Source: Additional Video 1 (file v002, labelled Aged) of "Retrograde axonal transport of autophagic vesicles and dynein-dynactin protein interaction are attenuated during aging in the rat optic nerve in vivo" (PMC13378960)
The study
The authors use two-photon microscopy in living, anaesthetised female Wistar rats to compare the movement of autophagic vesicles in optic nerve axons of young (3 months) and old (over 18 months) animals.

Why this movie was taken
It is a representative recording from the live imaging. A virus injected into the eye 3 weeks earlier makes retinal ganglion cells express LC3 fused to red mScarlet, shown here in grey. Bright puncta are LC3-positive vesicles; diffuse signal along axons is cytosolic LC3. Imaging is about 1 mm from the optic nerve head, synchronised to breathing. The cell body side is left; the arrow marks anterograde (rightward). Coloured, numbered lines with circles in the last frame are probably vesicle tracks; the paper does not explain the colours. Clock 0 to 178.98 s. Scale bar 10 µm.

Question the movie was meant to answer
Do LC3-labelled vesicles move along these axons in an aged animal, and if so, in which direction and how steadily?

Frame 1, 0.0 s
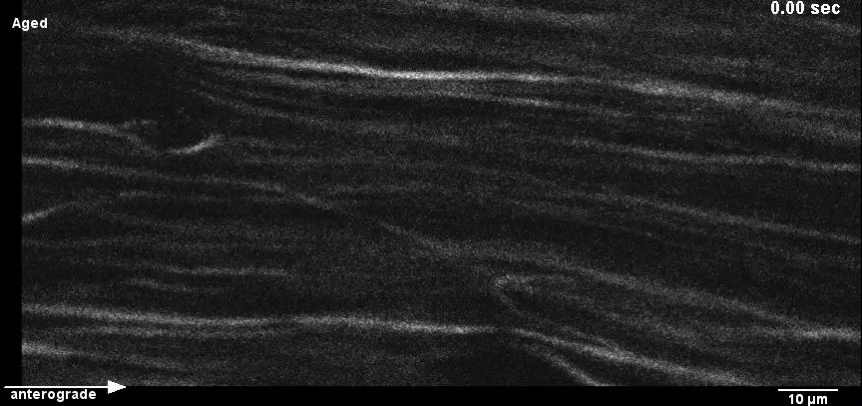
Retinal ganglion cell axons run in near-parallel bundles through this living, aged optic nerve, with their cell bodies off to the left in the eye and their targets in the brain to the right. Each labelled axon carries mScarlet-LC3. The protein is diffuse while cytosolic and becomes concentrated when it is lipidated onto autophagosome membranes. In other neurons, autophagosomes form largely in distal axons, mature by fusing with lysosomes, and are carried by dynein along microtubules back toward the soma, while kinesins can pull the same vesicles outward. The recording tests whether that traffic persists in an old animal, and whether it is steady and retrograde.

At the start, the cytosolic pool dominates: axons appear as continuous lines of differing brightness, probably reflecting unequal virus expression, axon calibre or depth. Few if any discrete puncta stand out from this diffuse signal, even in the close-up, so vesicles are sparse, dim or hidden at this moment. Most axons stay continuous across the field, but one bends sharply beside a dark, unlabelled area, possibly a glial cell or vessel, and another profile forms a hairpin, perhaps a distorted axon. A single frame cannot show transport direction or whether these shapes reflect ageing.

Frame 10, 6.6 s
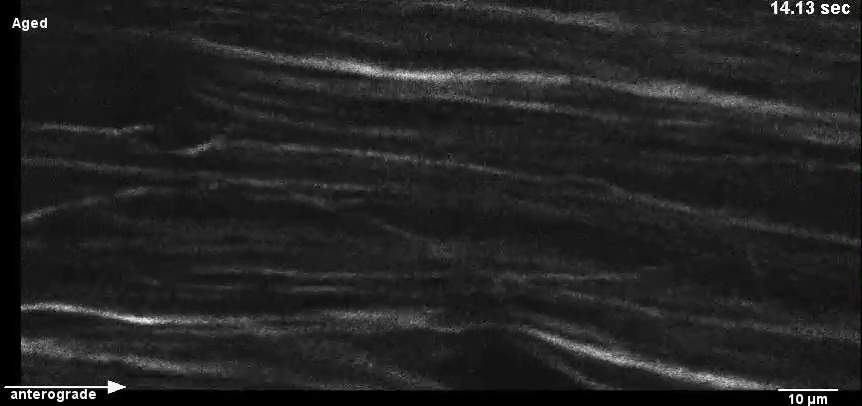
A faint LC3-positive spot moves toward its cell body in the axon that reaches the dark, unlabelled area. From about 5 to 14 s it travels some 4-5 µm, from a short straight tip to the point where the fibre bends, at about 0.5 µm/s. Autophagic vesicles in young rat optic nerve average about 0.46 µm/s in this direction (PMC11134632), so dynein probably pulls it. The straight tip stays lit as the spot leaves it, so a fibre end sinking out of focus does not explain the shift. The tip and the downward bend are visible together, so two fibres may overlap here.

Which axons lie in the optical section also changes. The bending axon now continues as a long, thin process toward the brain, while the hairpin fades and straighter segments appear in its place. Other axons dim or sharpen along tens of micrometres at the same time, which fits the nerve shifting slightly in depth better than LC3 redistributing separately inside many axons. The hairpin may be a bent axon that left the plane, or a slice through fibres at different depths.

An axon near the lower edge gains a bright, elongated stretch on its soma side. Without a compact punctum travelling along it, this may simply be better focus.

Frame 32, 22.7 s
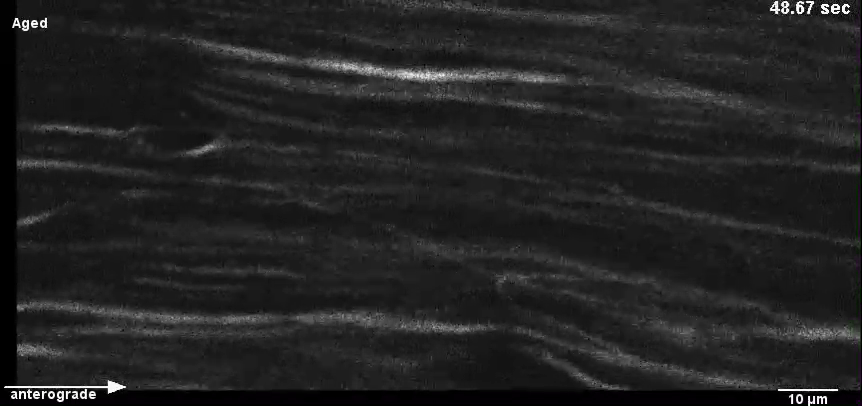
The faint LC3-positive spot beside the dark area probably continues toward its cell body until about 22 s, covering roughly another 8 µm at close to 1 µm/s before it can no longer be told from cytosolic LC3. It dims as its fibre defocuses, so this part of the run is less certain than the first 5 µm. One-directional travel of this length fits dynein, and its later loss may mean a pause, defocus or departure from the plane.

The bright stretch on the soma side of the lower axon fades, returns and fades again in the same place, which supports changing focus rather than LC3 cargo leaving. The rising axon above it keeps a short bright segment in place while a gap opens beside it, probably because the fibre crosses the imaging plane obliquely.

A short, bent process crosses the axon direction on the brain side from about 17 to 42 s, sometimes joined to a thin axon as a hook, and then disappears. By 48.67 s the hairpin is back as other axons dim or sharpen, so the nerve has probably returned close to its starting depth. The hairpin is therefore a persistent structure at that depth.

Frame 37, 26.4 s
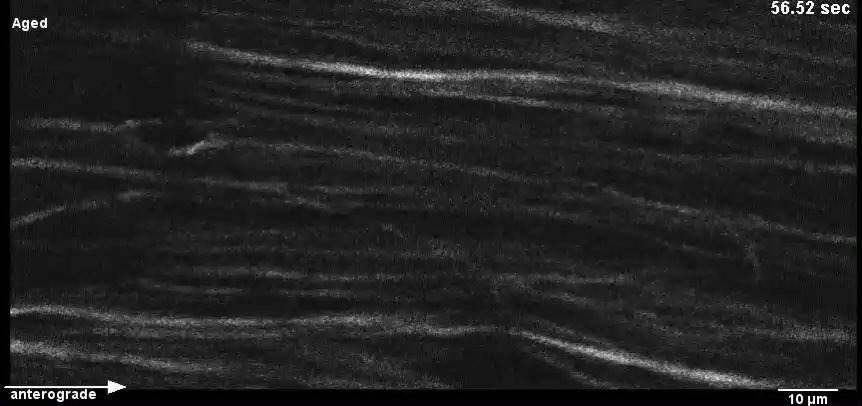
No LC3 vesicle can be followed in these aged axons over these 8 s, enough for only about 4 µm at 0.5 µm/s. The nerve again slips to a different depth: the hairpin fades while the axon bending beside the dark area regains its long continuation toward the brain. The lower axon does not regain its bright soma-side stretch, so this is not quite the depth seen at 14 s. The rising axon's gap closes, supporting an oblique fibre rather than separate LC3 deposits.

The bright upper axon gains signal toward the brain along roughly 30 µm in about 5 s. That could resemble anterograde flow, but it would be about ten times faster than typical autophagosome transport, and no compact vesicle leads it, so more of the axon has probably entered focus.

The short process that crosses the axon direction on the brain side returns faintly for about 3 s, at the site where it stood between 17 and 42 s. It is probably a fixed, kinked axon or branch that comes back whenever the depth does.

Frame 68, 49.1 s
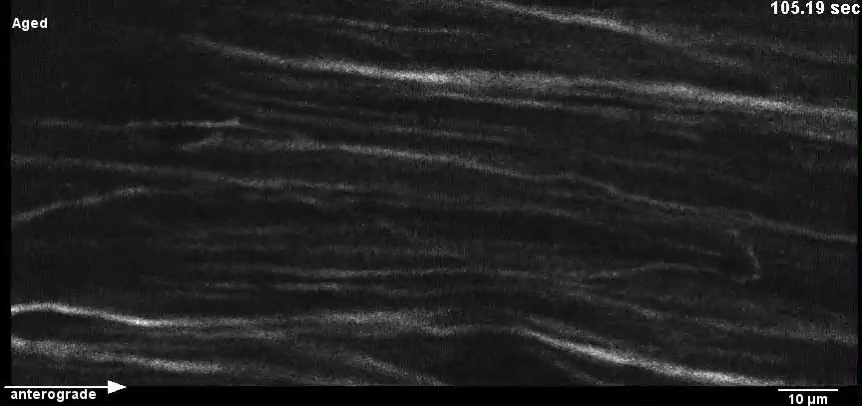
LC3 vesicles show no clear directed movement in these aged axons during this interval. In the nearly 49 s to 105.19 s, a vesicle running steadily at 0.5 µm/s would cover about 24 µm, yet the bright spots stay where they are.

The lower axon's soma-side stretch narrows and brightens near 80-83 s at a dip in its course. It then dims and recovers almost fully near 102-104 s without the bright spot advancing either way. Better focus on a curved axon is the simplest explanation, though a stationary LC3 compartment could add to it. The straight fibre beside the dark area shows a bright end that comes and goes at one site, clearest at 82-86 s and 94-105 s and dim between. This repeated return points to the fibre crossing the plane more than to a paused vesicle.

The crossing process on the brain side again appears joined to a thin axon, forming a hook. This favours a sharply bent axon over separate debris, but does not show that ageing bent it.

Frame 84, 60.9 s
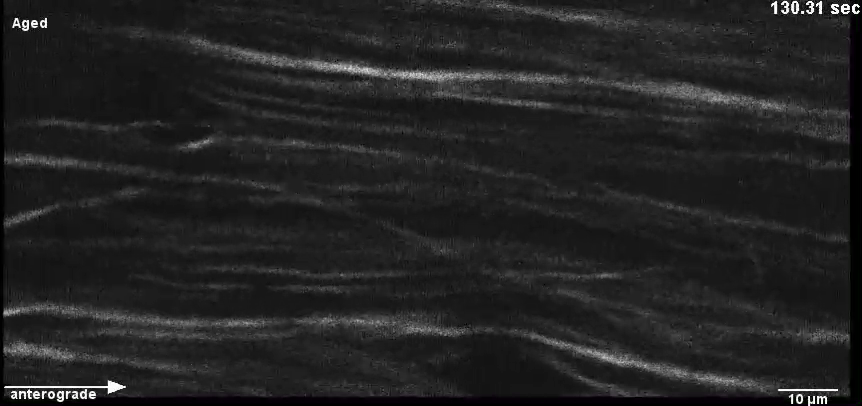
One LC3-positive spot starts moving toward the brain in this aged nerve. In a thin axon on the soma side of the hook, it shifts by roughly 10 µm between about 117 and 129 s. Kinesin is the likely motor for this direction. In a second faint axon above it, an even dimmer spot drifts toward the soma from about 107 to 119 s, over some 12 µm. That second spot barely exceeds the diffuse cytosolic LC3 and would not be convincing alone.

The bright spot at the lower axon's dip fades by 109.90 s without reappearing farther along, favouring focus over a fixed LC3 compartment. The bright end of the straight fibre beside the dark area is gone by 113.04 s and returns only briefly near 119 s, as expected of a fibre slipping through the plane. The adjacent bend brightens in place.

By 130.31 s the lower axon runs almost unbroken past the unlabelled region, joining stretches that looked separate. An oblique central axon sharpens while the brain-side hook fades to a short remnant. These simultaneous changes fit another small depth shift, and show that gaps in LC3 signal here need not mean broken axons.

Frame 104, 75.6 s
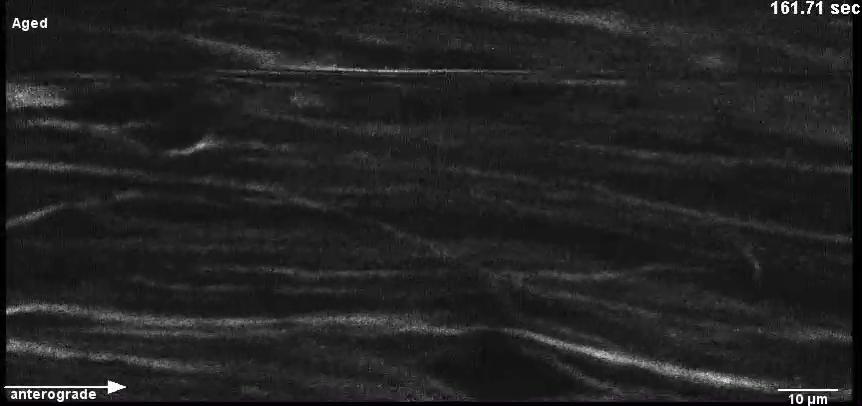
LC3-positive spots travel in opposite directions through neighbouring aged axons. In the thin axon on the soma side of the hook, the brainward spot gains about 4 µm up to 135 s, stands almost still until about 143 s, and reappears about 3-4 µm farther along at 144 s. Above it, a fainter spot moves toward the soma by more than 10 µm between about 130 and 144 s, close to 1 µm/s. Sliding of the nerve cannot carry cargo both ways, so this is probably motor-driven: kinesin outward, dynein toward the soma.

The nerve holds a fairly stable depth until about 146 s, with the long thin axon beyond the bend nearly continuous. That axon then fades by 150.72 s along with the brain-side hook, which is back by about 160 s. The hook's return at the same site supports a fixed, bent process.

At 161.71 s the upper axon suddenly collapses to a thin, straight line while the lower axons keep their shape. The nerve probably jolted, perhaps with a breath or pulse, while only its upper part was being scanned, so this is neither axon breakage nor LC3 cargo streaming. Beside the dark area, the soma-side segment again dips faintly toward the bright bend.

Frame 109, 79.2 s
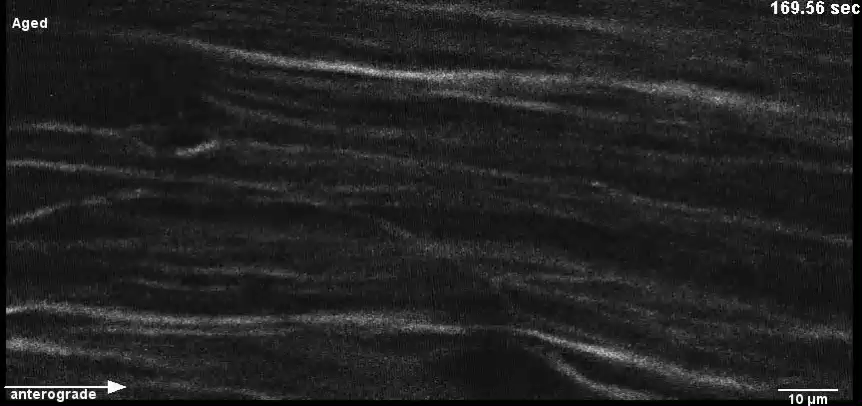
No LC3 vesicle can be followed with confidence in these aged axons over these 8 s, which allow only about 4 µm of travel at 0.5 µm/s. The upper axon regains its full width and course by 163.28 s, within one frame, which confirms that its collapse was a brief jolt of the nerve rather than damage.

Beside the dark area, the soma-side segment first runs straight past the bend as a thin line, then by 169.56 s dips toward it again. Two fibres at slightly different depths probably alternate here.

The nerve probably drifts in depth again near the end. The brain-side hook fades out while a fibre beneath the lower axon, next to the dark region, brightens along its length without a leading punctum. A small bright spot appears on a thin brain-side axon at 169.56 s, but one noisy frame cannot distinguish an LC3 vesicle from a chance fluctuation.

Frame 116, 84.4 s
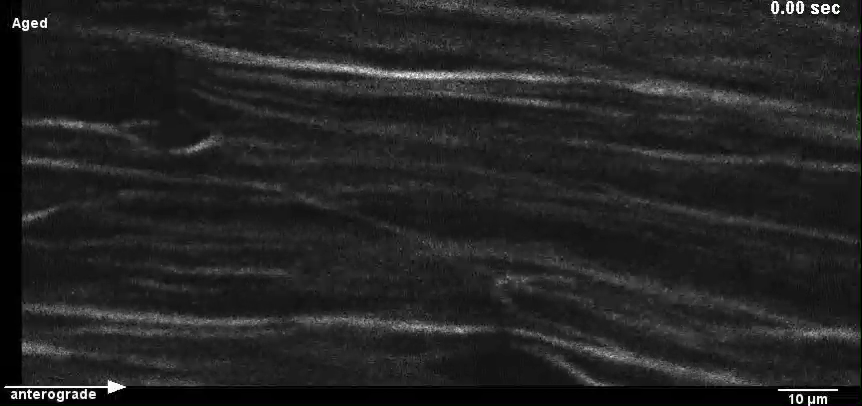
Over the last 9 s of the recording, time for about 5 µm at 0.5 µm/s, no LC3 vesicle can be followed toward soma or brain in these aged axons. The small bright spot on the thin brain-side axon is gone by 171.13 s and does not reappear farther along, so it was probably noise or a brief focus change.

The rising axon breaks into two stretches as a rounded patch gathers beyond its gap, clearest at 177.41 s. That patch stays in place, so the fibre crossing the focal plane explains it better than a moving autophagosome, though a stationary LC3 compartment remains possible. Meanwhile the hairpin fades and the long axon past the bend sharpens, again indicating a small depth shift.

The clock then returns to 0.00 s, so the hairpin's sudden return is a replay, not a response. Comparing start and end, the main axons keep their course for 179 s. Slow, dim or out-of-plane vesicles may still have been missed.

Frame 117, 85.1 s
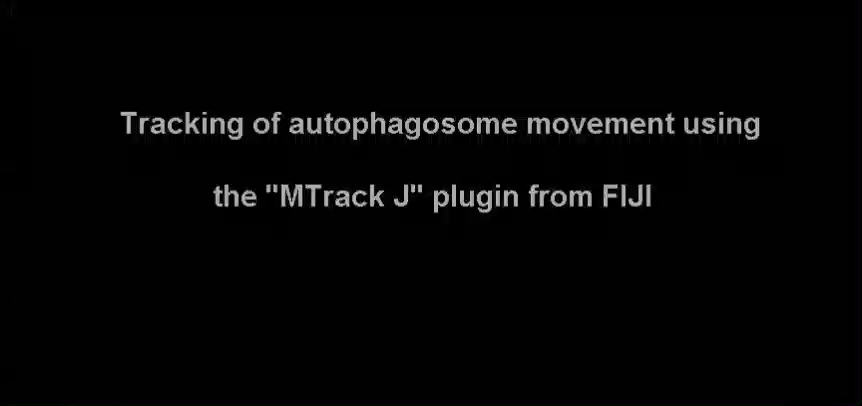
The axons are not shown here: a title card announces that autophagosome movement will be tracked with MTrackJ, so this interval adds nothing about the nerve itself. It does tell us that the authors judged some LC3-positive vesicles in their recordings to be trackable. Any vesicles have to be read as dim, small spots against bright cytosolic LC3, so their scarcity to the eye should not be taken as absent transport in the aged animal.

MTrackJ tracks are usually placed by hand, frame by frame, so they record an observer's judgement. A convincing track should run along one axon independently of its neighbours, since the nerve's own shifts would carry many structures together. Even then, LC3 alone cannot separate autophagosomes from vesicles already fused with endosomes or lysosomes, so "autophagosome" may cover several maturation stages.

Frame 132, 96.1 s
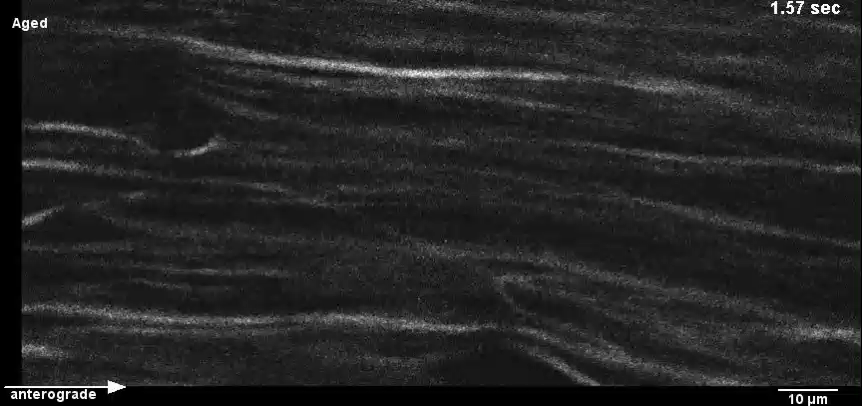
The same aged axons are shown again from the start of the recording, now at 1.57 s, so this is a second viewing and not a later state of the nerve. The hairpin is present, and the axon beside the dark area ends in its short bright bend, matching the depth seen at the start. Cytosolic LC3 still dominates: the upper axon is brightest over tens of micrometres, with no compact punctum standing clear of it.

No track is drawn yet, so the authors' chosen vesicles cannot be identified. A vesicle moving at the 0.5 µm/s seen in other neurons would advance only about 0.8 µm per 1.57 s frame, less than the apparent width of the brighter axons. Such small steps are easily lost against the diffuse LC3 and the nerve's own shifts, so a convincing track must build up over many frames along a single axon.

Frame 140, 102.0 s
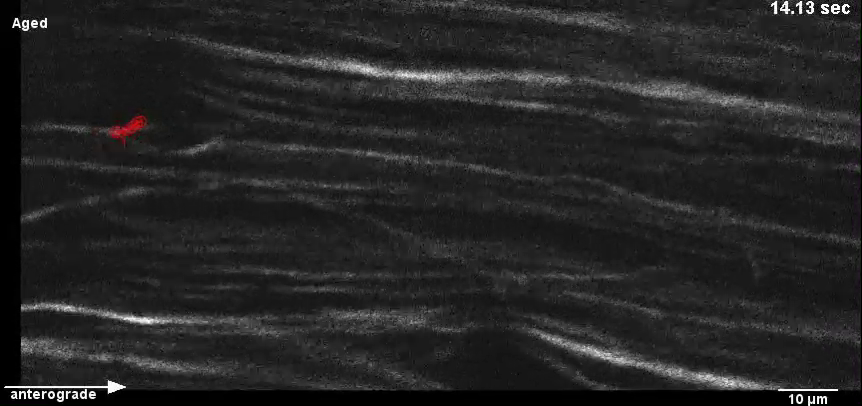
In this aged nerve, the authors trace one LC3-positive vesicle moving back toward its cell body, on the soma-side segment next to the dark, unlabelled area. Their track appears at 4.71 s near the segment's brain-side end and lengthens somaward by nearly 5 µm by 14.13 s, about 0.5 µm/s. This matches the average of retrograde autophagic vesicles in young rat optic nerve, about 0.46 µm/s (PMC11134632), so dynein probably pulls it along microtubules, though the motor is not labelled here.

The marks hide the vesicle in this viewing, but they lie within about 1 µm of the faint spot seen moving along the same segment in the unmarked viewing. The adjacent bright bend does not retreat with it, which argues against the nerve simply sliding sideways. The nerve again changes depth as the hairpin fades and the rising axon's gap closes. The straight tip of the segment stays lit after the spot has left it, so loss of focus at the fibre's end does not explain the somaward travel.

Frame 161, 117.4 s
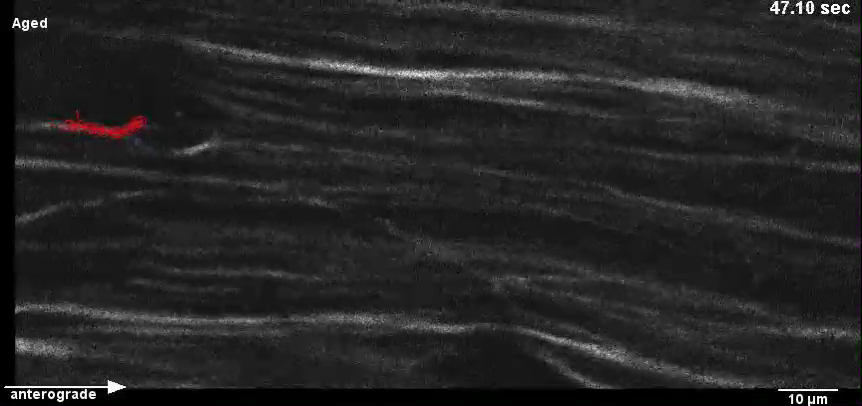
In this aged axon, the traced LC3-positive vesicle runs faster toward its cell body, and then its track stops growing. Between 14.13 and 21.98 s the authors' track lengthens by nearly 8 µm, about 1 µm/s, or twice the earlier pace. Its soma-side end then stays put until 47.10 s.

The run is one-directional, as expected of dynein pulling along a microtubule, and the faster stretch begins once the vesicle has passed the bend in its fibre. The stop could be a true pause, for instance at a microtubule end or through dynein detaching or an opposing kinesin engaging. Equally, the authors may simply have lost the vesicle and ended the track. The fibre had slipped out of focus by then, and in the unmarked viewing the spot fades into cytosolic LC3 at about this time.

The neighbouring bend and main axons do not slide somaward with the track, which favours transport inside one axon. The nerve still shifts in depth: the lower axon's bright stretch fades by 31 s and the hairpin returns by 47 s.

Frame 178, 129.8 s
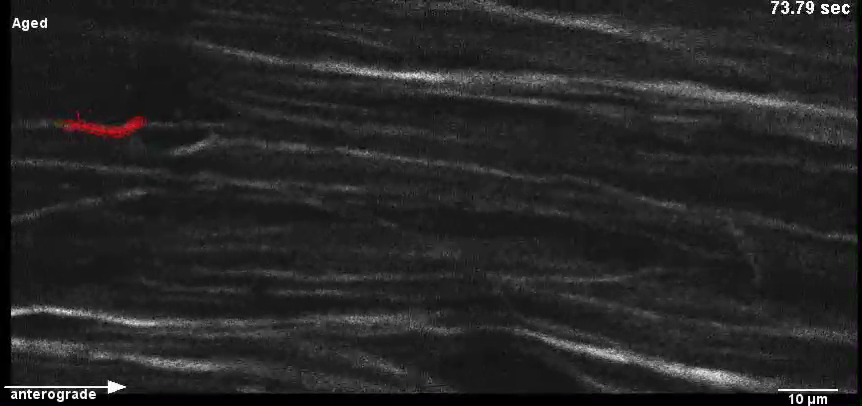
In this aged axon the traced LC3-positive vesicle makes no further net progress toward its cell body. The soma-side end of its track holds its place from 47.10 to 73.79 s, when steady travel at 0.5 µm/s would add about 13 µm. A faint length of axon continues somaward of that end, so the fibre itself does not obviously stop there. The vesicle may be paused, shuttling back over ground already marked, or no longer tracked. The overlapping marks cannot separate these, so the stop cannot be credited to dynein detaching.

At 59.66 and 73.79 s the traced fibre also appears to run on toward the brain as a thin line above the bright bend. This favours two neighbouring axons over one kinked axon.

The brain-side hook and the lowest fibre's extension appear together near 57-60 s, weaken at 64 s and return by 74 s, as expected of the nerve rocking in depth. The lower axon's brightening at its dip probably has the same cause.

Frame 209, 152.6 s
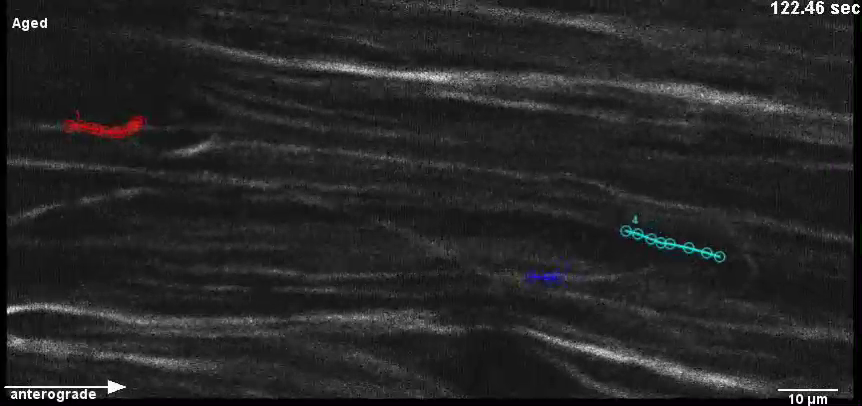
A second LC3-positive vesicle in this aged nerve is traced moving toward its cell body, in a faint axon on the soma side of the hook. Its track starts at 106.76 s and extends somaward by about 14 µm by 120.89 s, roughly 0.9-1 µm/s, then gains nothing to 122.46 s. That is about twice the retrograde average in young rat optic nerve (PMC11134632), but that average includes slower vesicles. Advances are uneven. Dynein is the likely motor. Neighbouring axons do not slide with it, which favours transport inside one axon over movement of the whole nerve. Only a very faint spot accompanies this stretch in the unmarked viewing, so it rests largely on the authors' judgement.

A third traced vesicle appears at 116.18 s in a thin axon nearby. Its soma-side end stays fixed while the other end advances about 3 µm toward the brain by 120.89 s, so it is probably moving outward. The first vesicle's track gains no further ground, while the fibre just brainward of it brightens and fades in place, as expected from focus.

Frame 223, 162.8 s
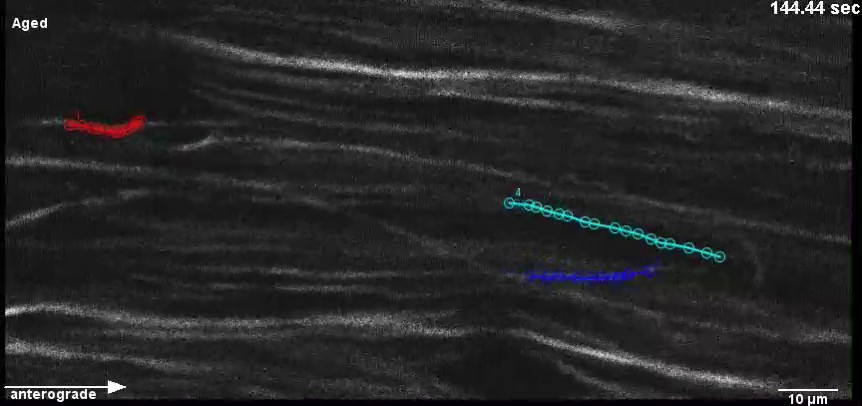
In this aged nerve, LC3-positive vesicles are traced moving in opposite directions at the same time. The third vesicle's track lengthens toward the brain by about 16 µm in 22 s, averaging 0.7 µm/s, so it is anterograde. It nearly stalls between about 135 and 143 s, then advances again and follows its axon's upward bend. Kinesin probably pulls it outward, though LC3 does not reveal the motor or the vesicle's maturity. This is faster than the anterograde average of about 0.3 µm/s in young rat optic nerve (PMC11134632), as a selected run may be.

The second vesicle gains about 21 µm toward its soma, averaging nearly 1 µm/s, probably driven by dynein. Its track gains nothing at 122-126 s or 130-133 s, so this run may include brief pauses, or the vesicle was not marked then.

Sliding of the nerve cannot carry cargo both ways in nearby axons, which is the strongest evidence yet for active transport here. Most of the third path, and the second path after about 130 s, also follow faint moving spots in the unmarked viewing. The first vesicle's track gains nothing.

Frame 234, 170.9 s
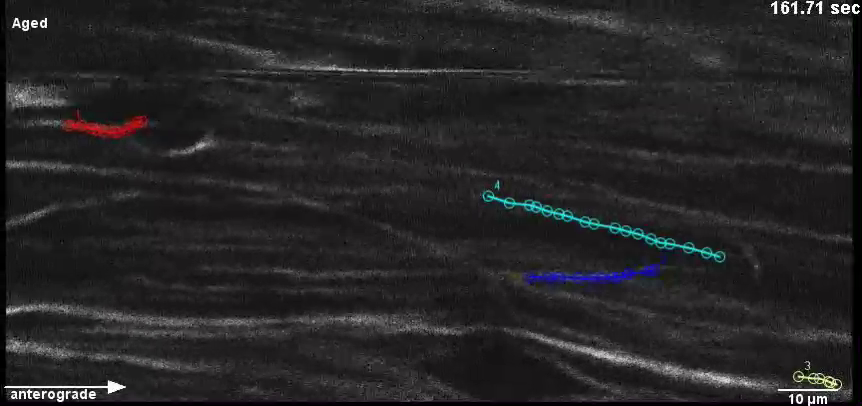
A fourth LC3-positive vesicle in this aged nerve is traced moving toward its cell body, near the brain-side edge, along or just above the line of the bright lower axon. Its track is only about 1 µm long at 147.58 s and barely grows until 153.86 s. It then extends somaward, reaching about 6 µm by 161.71 s, with the last stretch near 0.8 µm/s. A slow start followed by a faster run fits dynein overcoming weak engagement or opposing kinesin, but hand-placed marks could produce the same unevenness.

The second vesicle gains a further 3-4 µm toward its soma by 147.58 s, then nothing for 14 s. It may have paused, left the focal plane or been lost. The anterograde vesicle's track gains its last 1-2 µm by about 147 s, and the first track stands still.

The nerve's jolt at 161.71 s flattens the upper axon, while the lower axons beside the fourth track hold their course, so the jolt does not explain that vesicle's advance.

